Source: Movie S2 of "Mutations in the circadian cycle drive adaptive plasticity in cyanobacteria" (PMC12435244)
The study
The authors kept the cyanobacterium Synechococcus elongatus PCC 7942 for about 1,200 generations under continuous strong light, 41 °C and high CO2, then compared the evolved strain, C11, with its ancestor. C11 carries several mutations, including an early stop codon in sasA, which encodes a kinase in the clock output pathway.

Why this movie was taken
It is one of four single-cell time-lapses (wild type, C11 and two single mutants) with the same reporter. The cells here are C11 carrying YFP-LVA under the promoter of sigC, a clock-controlled gene, so the YFP signal reports that promoter's activity. Cultures were presynchronised for 72 h in light–dark cycles, then filmed in continuous light (60 µmol photons m−2 s−1, 30 °C, air-level CO2). Single panel; clock printed from 0.00 to 70.50 h, 95 frames, about 45 min apart if evenly spaced. Scale bar 10 µm. Colours are not explained; green-yellow is probably YFP and red-orange probably pigment autofluorescence.

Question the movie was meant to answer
How does sigC promoter activity behave over time in C11 cells under continuous light?

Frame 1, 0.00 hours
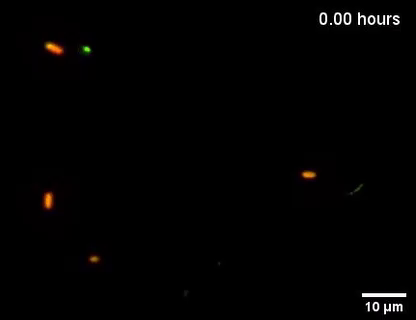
Each rod is a single C11 cell of *Synechococcus elongatus*, a photosynthetic bacterium with its own circadian clock. In wild type, KaiA, KaiB and KaiC drive a roughly 24 h cycle of KaiC phosphorylation. KaiC stimulates the kinase SasA, which phosphorylates the transcription factor RpaA, while CikA promotes its dephosphorylation, so clock time becomes rhythmic transcription. C11's early stop in sasA probably removes the main input to RpaA. In other work, sasA loss leaves weak, low-amplitude expression rhythms, although the Kai oscillator can keep cycling. The LVA tag marks YFP for proteolysis, so the signal should fall when the sigC promoter quietens as well as rise when it fires. After entrainment, constant light removes the external timing cue, testing whether promoter activity still cycles, drifts or stays flat.

At the start, four well-separated, pigmented cells about 2–4 µm long are present, the shortest possibly newly divided. Their pigment signal suggests intact thylakoids and phycobilisomes. A yellowish component suggests some sigC promoter activity, differing modestly between cells, but overlap with pigment makes its level uncertain. The compact YFP-channel body without pigment is probably a dead cell or debris, and the faint thread is probably debris; neither should be read as promoter activity. One frame cannot reveal rhythm or phase.

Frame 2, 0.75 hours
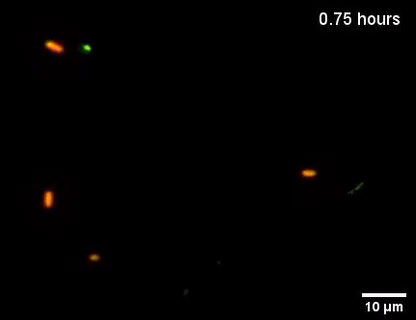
The C11 cells show no clear change in sigC promoter activity, length or number over these first 45 minutes. The same four pigmented rods remain, with no new septum or separation. Their YFP and pigment signals are steady, so reporter synthesis is probably close to balancing loss through LVA-directed proteolysis and dilution by growth.

That does not yet argue for or against a rhythm, because the interval covers only about 3% of a circadian day and *Synechococcus* at this light and temperature typically needs many hours to double. A slow rise or fall in transcription would be hard to see, especially as YFP must also mature and be degraded.

The longest cell still has relatively more YFP-like signal at one pole. This probably reflects uneven pigment or channel overlap, since soluble YFP should diffuse through the cytoplasm within seconds. The pigment-free body is also unchanged, so it still looks like a dead cell or debris.

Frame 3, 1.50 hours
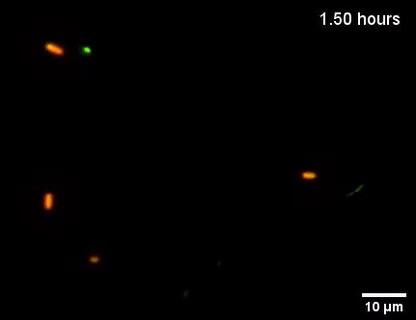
The C11 cells still hold sigC promoter activity and growth close to steady 1.5 h into continuous light, with one exception. The same four pigmented rods remain, with no measurable elongation, septum or new daughter. In the three larger cells YFP stays within about 5% of its starting level. The shortest cell dims by roughly a fifth in YFP and by a tenth in pigment, well beyond the few-per-cent flicker of its neighbours. Because both signals fall together, this is probably a change in the whole cell, such as a slight tilt or loss of condition, rather than its promoter quietening.

The steadiness of the others mainly limits how fast things can be moving. If the promoter had shut off abruptly, LVA-directed proteolysis would probably have begun to dim the YFP by now, depending on how fast these cells degrade the tag; no such fall is visible. A gradual circadian rise or fall, or a flat output caused by the missing SasA, would look the same over so short a window. The cells shift together with the debris, so this is stage or pad drift, not motility.

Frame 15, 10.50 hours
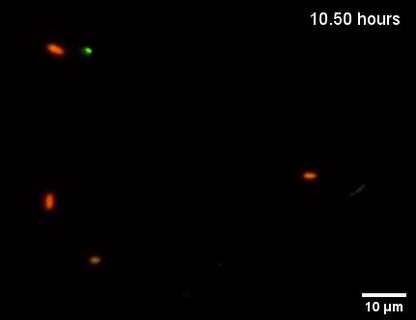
Three of the four C11 cells are steadily losing YFP, so their sigC promoter output is probably falling. The loss starts by about 3 h, reaches 13–22% at 4.5 h and about 40% at 10.5 h, including at the YFP-rich pole of the longest cell, while their pigment signal changes by only about 5%. The shortest cell behaves differently. It dims in both YFP and pigment until about 3 h, then both recover, so by 10.5 h its YFP-to-pigment balance is the same as at the start or slightly higher.

None of the cells has divided, and only the shortest is perhaps slightly larger, so growth dilution, which I earlier counted as a loss route, contributes little in the three. Reduced synthesis with continuing LVA-directed proteolysis is the likeliest cause. Bleaching is unlikely to explain it, because the bright pigment-free body loses only about 6%, and pigment has not risen enough to mask the YFP.

A slow decline could be the falling phase of a residual rhythm, or a one-way adjustment to constant light and the new medium. Only a later recovery would favour cycling.

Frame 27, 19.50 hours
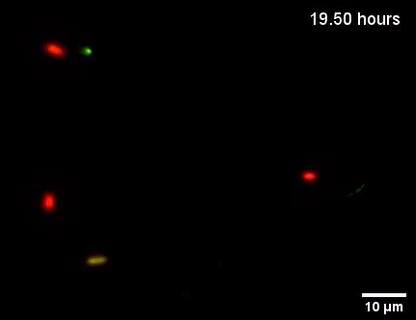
The C11 cells have split into two physiological states: one turns up its sigC reporter and starts to grow, while the others lose theirs. Between about 12 and 16.5 h the shortest cell's YFP per unit area rises by roughly half, with little change in pigment, and then levels off. Over the interval it lengthens from about 2.4 to 4.4 µm and doubles in area, without visible division. Growth dilutes YFP, so the promoter must be making it faster than before, either because the cell has resumed growth or as a first clock-timed rise. Wild-type cells filmed the same way also brighten around this time, so the second reading is open; a later fall would support it.

The other three do not clearly elongate. Their YFP falls further, to about a third of its start by 16.5 h, while their pigment fluorescence brightens by 20–25% at first. Defocus spreads their outlines but does not easily account for more light. These cells are probably arrested or damaged, with little new YFP made and perhaps more absorbed light escaping photochemistry as fluorescence, for instance through photoinhibition or uncoupled phycobilisomes.

This weakens my earlier suggestion of a falling circadian phase, because the loss tracks failure to grow. Their near-loss of YFP alongside strong pigment also shows that pigment leaks little into the YFP signal, so the growing cell's YFP is real.

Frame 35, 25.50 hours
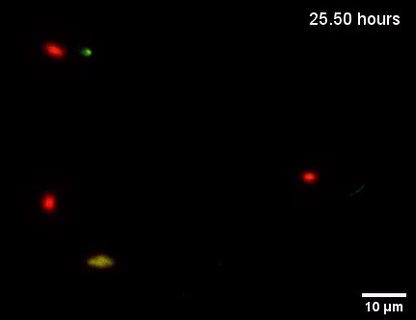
The growing C11 cell has probably completed its first division, with its daughters now sliding alongside each other. It lengthens from about 4.4 µm to almost 6.5 µm by 23.25 h, a doubling pace of roughly 7–8 h, and arches at its middle. By 24.75 h it is a broad, lens-shaped body that no longer lengthens. A rod whose two halves separate while still pushing against the pad would buckle and fold this way. No septum is resolved, so swelling or bending of one cell is not excluded.

Its YFP holds at the level it reached by 16.5 h, with an unchanged balance to pigment, so sigC promoter-driven synthesis is offsetting growth dilution and proteolysis. The earlier rise has therefore not been followed by a fall, as a wild-type-like cycle would require; wild-type YFP filmed the same way is near a trough by now. This fits weakened RpaA-dependent output, though a low-amplitude rhythm could be missed.

The other three cells neither grow nor regain YFP, and their pigment fluorescence stays strong. This further supports arrest over a falling circadian phase that would recover.

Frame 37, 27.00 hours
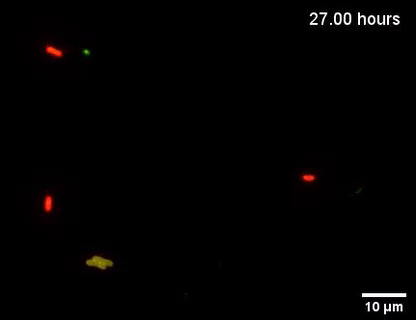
The growing C11 lineage has now clearly divided. Two rods probably lie side by side, slanted the same way and offset by about half a length, which gives the cluster its stepped outline. Swelling or bending of a single cell, which I left open earlier, is now unlikely; the smooth lens at 25.50 h was partly defocus. Each daughter measures roughly 4–4.5 µm, so their combined length of about 8.5–9 µm fits continued growth with a doubling time of roughly 8 h. A third cell within the pair cannot be excluded.

Both daughters carry a similar balance of YFP to pigment, so they probably inherited the same regulatory state and both kept the sigC promoter active through division. The sharper focus makes them look brighter, so this step is not evidence of a rise. There is still no trough about 27 h into constant light, though they are sisters and count as one lineage.

The three other cells look slimmer only because focus improved; they do not elongate, and the small YFP gain that appears with the sharper focus is not a recovery, which is consistent with arrest.

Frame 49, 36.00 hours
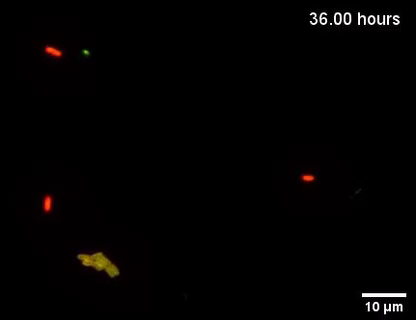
The growing C11 lineage is building a microcolony and has probably entered its second round of division. The two sisters lie almost flush by 30 h, then lengthen together. From about 31.5 h the far end bends, and by 36 h the cluster is about 10 µm from end to end and breaks into offset segments, probably four cells. Its area rises 2.2-fold over these 9 h, a doubling time of about 8 h. Daughters that push against each other and the pad would kink this way.

The sigC promoter stays active through about 1.5 circadian days, but the YFP-to-pigment balance slips by about 8%, from 0.92 to 0.85. Much of this comes from one end of the cluster, where pigment shows more from about 33 h. A local fall in reporter, more pigment or uneven focus could each explain it. A shallow circadian dip is also possible, since wild-type cells filmed the same way are near a trough at 31 h, but theirs is far deeper.

The other three cells still do not grow; their slight late shift toward YFP is too small to count as recovery.

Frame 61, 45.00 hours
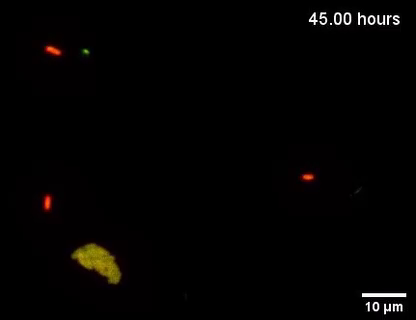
The growing C11 lineage keeps expanding without shutting down the sigC promoter, and its cells pack from a loose, kinked chain into a compact microcolony. Its area doubles over 9 h, close to the earlier pace. One cell swings outward from the middle by about 39 h, and by 42–43.5 h growing cells fill the gap beside it. Growth pressure and adhesion between neighbours probably drive this folding. Further divisions are likely, perhaps giving six to eight cells, but their borders are too blurred to count.

YFP per unit area and its balance to pigment each drift upward by less than about 12%, with neither peak nor trough. In the wild-type movie the same reporter rises almost twofold from about 31 h to a peak near 41 h and then falls, so C11 lacks that cycle at the time it should be clearest. The pigment-rich end seen earlier blends into the rest by 43.5–45 h, so it was not the start of a spreading decline. This fits weakened rhythmic output, though a shallow rhythm remains possible.

The three other cells still do not grow; their slightly more YFP-like cores could simply reflect fading pigment.

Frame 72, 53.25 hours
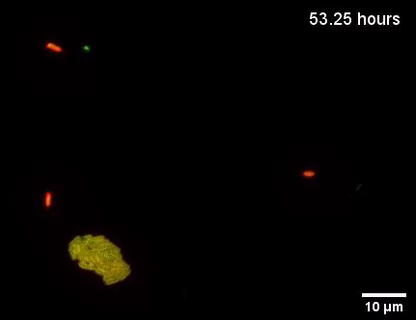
The growing C11 lineage keeps growing, with its area now doubling in about 9–10 h rather than the earlier 8–9 h, and its cells still show no colony-wide shutdown of the sigC promoter. The microcolony's area rises about 1.8-fold in 8.25 h. Cells widen it more than they lengthen it and partly fill the notches along its sides, as expected when dividing rods slide alongside neighbours that adhere and confine them. Better focus late on resolves many aligned rods, probably more than a dozen.

YFP keeps a nearly constant balance to pigment past two circadian days, strengthening the case for weak or damped rhythmic output; wild-type YFP filmed the same way falls by about a third from its peak over these hours. From about 46.5 h, a small patch near one end looks dimmer and poorer in pigment. It persists as the colony grows, so it may be one or two cells with less phycobilisome pigment, or cells lying out of plane; it does not spread like a circadian decline.

The three other cells do not grow, and their YFP signal creeps up only slightly as pigment fades, so arrest remains likely.

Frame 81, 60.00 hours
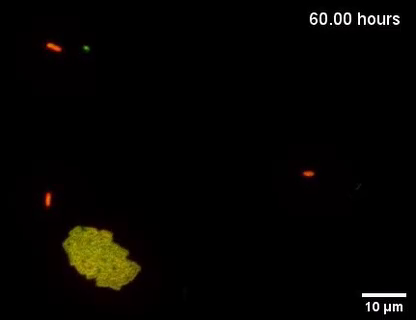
The growing C11 lineage keeps dividing with the sigC promoter still active throughout the microcolony. Its area rises about 1.6-fold in 6.75 h, a doubling time near 10 h, slightly slower than the 8–9 h of its first divisions, so crowding or local shading may be starting to tell. Area gives perhaps 20–40 cells. Cells fill the concave flank, while others project briefly at the margin before neighbours catch up, as expected when each rod elongates along its own axis and pushes its neighbours outward in a probable monolayer.

YFP holds its balance to pigment, rising only from 0.90 to 0.93, at 2.5 circadian days. The lineage has now passed through opposite phases of a 24 h cycle more than once without a colony-wide trough, further favouring flat or strongly damped output. Desynchronised cells could also average out, but brightness within the colony varies by only about 10%, with no clear mosaic. Wild-type colonies filmed the same way do show such a mosaic when their YFP peaks. The small pigment-poor patch persists locally without spreading.

The three other cells still do not grow; their slight shift toward YFP could be pigment loss.

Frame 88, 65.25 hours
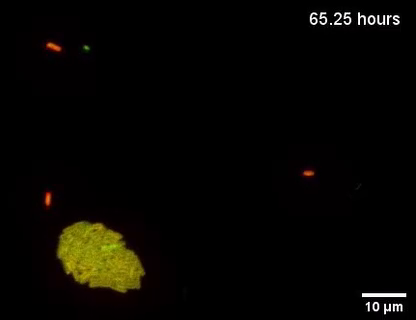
The C11 microcolony keeps growing with the sigC promoter active throughout, but one spot near the notched flank suddenly brightens. Between 64.50 and 65.25 h, a rod-shaped streak up to about 4 µm long becomes much brighter in the YFP channel, without a matching rise in pigment. A burst of sigC transcription in one cell is possible, but a jump within 45 minutes with no gradual rise is fast for YFP synthesis and maturation. Damage with pigment loss and non-specific fluorescence, passing debris, or a cell squeezed above its neighbours are alternatives; an exposure artefact is unlikely, as surrounding cells do not brighten. Later frames must show whether it persists.

Elsewhere, YFP keeps its balance to pigment with no colony-wide trough, still favouring flat or strongly damped output. Area rises about 1.4-fold in 5.25 h, a doubling time near 11 h against 8–9 h in the first divisions, so growth is slowing gradually, probably through crowding, shading or local depletion of inorganic carbon.

The pigment-poor patch persists locally; the three isolated cells still do not grow.

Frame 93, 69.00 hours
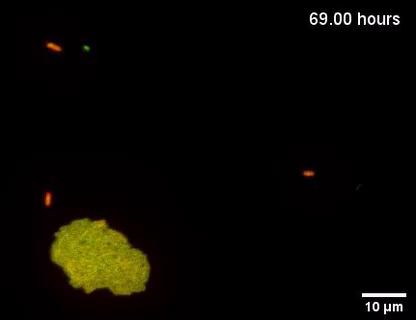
The C11 microcolony is still growing with its sigC promoter active nearly three circadian days into constant light, and no colony-wide trough has appeared. Area rises about 1.25-fold in 3.75 h, a doubling time of 11–12 h, which continues the gradual slowing and again fits crowding, shading or local nutrient limitation. YFP edges up slightly relative to pigment, which hardly changes; this continues a slow climb under way since about 36 h and is too gradual to be a circadian rising phase.

The bright streak near the notch fades sharply by 66.00 h, leaves a faint trace at 66.75 h and is gone by 67.50 h. A sigC burst seems unlikely, because most of the YFP would have to be made and cleared within about an hour and a half. Passing debris or a dying cell is more plausible.

One or two cells at the margin facing the isolated rods become richer in pigment relative to YFP. They begin to resemble the three non-growing cells, so local stress or slowed growth is a possible cause. The three themselves still do not grow.

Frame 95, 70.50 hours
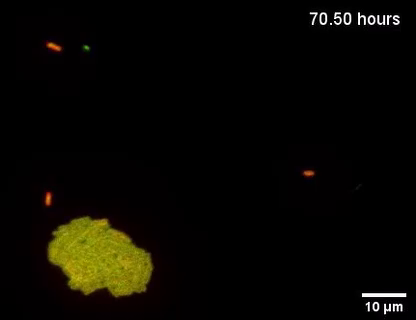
The C11 microcolony ends the movie still growing, with its sigC promoter active almost throughout. Its area rises about 1.09-fold in 1.5 h, a doubling time near 12 h, so growth has slowed gradually from about 8 h in the first divisions, probably as cells crowd and shade each other. Marginal cells push outward on nearly all sides, while the notched flank stays open.

YFP holds its balance to pigment at 70.5 h, nearly three circadian days into constant light, without a colony-wide trough. The wild-type movie shows what is missing: the same reporter cycles there about every 25 h, with YFP swinging almost twofold. C11's sustained output fits lost SasA input to RpaA, of which sigC is a direct target (PMC5199125), and the sasA mutant movie is similarly flat, which supports that cause. It is still one C11 lineage, and any rhythm of about a per cent would be lost in the noise.

The pigment-rich cell at the margin does not shift further, while a neighbour along that edge becomes slightly more pigment-rich. This looks like local variation, not progressive arrest. The three isolated cells still do not grow.

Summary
In *Synechococcus*, the Kai oscillator normally drives rhythmic transcription through SasA and the regulator RpaA, which targets sigC directly (PMC5199125). C11's early stop in sasA probably weakens that link. Here, YFP-LVA reports the balance between sigC promoter-driven synthesis and loss by proteolysis and growth dilution.

Four pigmented C11 cells start with YFP signal. In three, YFP begins falling by about 3 h and drops to a quarter of its start by 19.5 h; they never clearly grow, and their pigment brightens by 20–25% before fading slowly, so they are probably arrested or damaged. The shortest cell raises its YFP by roughly half between 12 and 16.5 h as it starts clear elongation, then holds it, and has divided by about 27 h. Its descendants form a kinked chain of probably four cells by 36 h, then a compact microcolony of perhaps 20–40 cells by 60 h. Colony area doubles in about 8 h at first and 11–12 h by the end, a gradual slowing that probably reflects crowding or shading.

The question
In the growing C11 lineage, sigC promoter activity is sustained and shows no detectable circadian rhythm. After the first rise, the YFP-to-pigment ratio stays between about 0.85 and 0.97, with only a shallow dip near 35 h and a slow upward drift. A 24–25 h cycle fitted from 30 h onward has an amplitude of about 1%, no better than noise. The wild-type movie, measured the same way, cycles with peaks near 15, 41 and 66 h and a fitted amplitude of about 28%, so the reporter and the measurement can reveal a rhythm. The sasA mutant movie is flat like C11, while the other single mutant cycles strongly. Loss of SasA is therefore enough to explain the missing rhythm.

The early YFP decline in the other three cells accompanies failure to grow. Their YFP creeps back to about 45% of its start over the last 40 h as pigment fades, with no daily peak, so it is not cycling. Limits remain: only one C11 lineage grew, each movie may be displayed on its own scale, so whether C11's level is high or low relative to wild type cannot be judged, and the first rise, at a time when wild type also brightens, could be a remnant of entrained timing.

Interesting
1. YFP falls in three cells before the fourth clearly starts growing. The growing cell was not the brightest at the start, so it is the loss of sigC activity, rather than its initial level, that may mark cells that will not grow. Confidence is low to moderate, with only four cells. Many cells could be tracked with a constitutive reporter and a viability dye.

2. The colony slows gradually, without a daily pause. In other work, the clock modulates the probability of division through the day, and elevated KaiC ATPase activity has been proposed to inhibit FtsZ-ring formation through a clock output pathway (PMC6275512), so C11 may have lost this modulation. Confidence is low, because area reports growth and individual divisions are unresolved. Division times could be scored by phase-contrast or with labelled FtsZ in C11, wild type and a sasA mutant.

3. C11 cells stay uniform, with YFP brightness varying by about 10% within the colony, whereas wild-type colonies at their peaks become a mosaic of bright and dim cells, with about twice the variation. Losing SasA input may remove cell-to-cell differences in how strongly the clock drives sigC. Confidence is moderate for the pattern and low for the cause. Single-cell tracking with separate channels would test it.

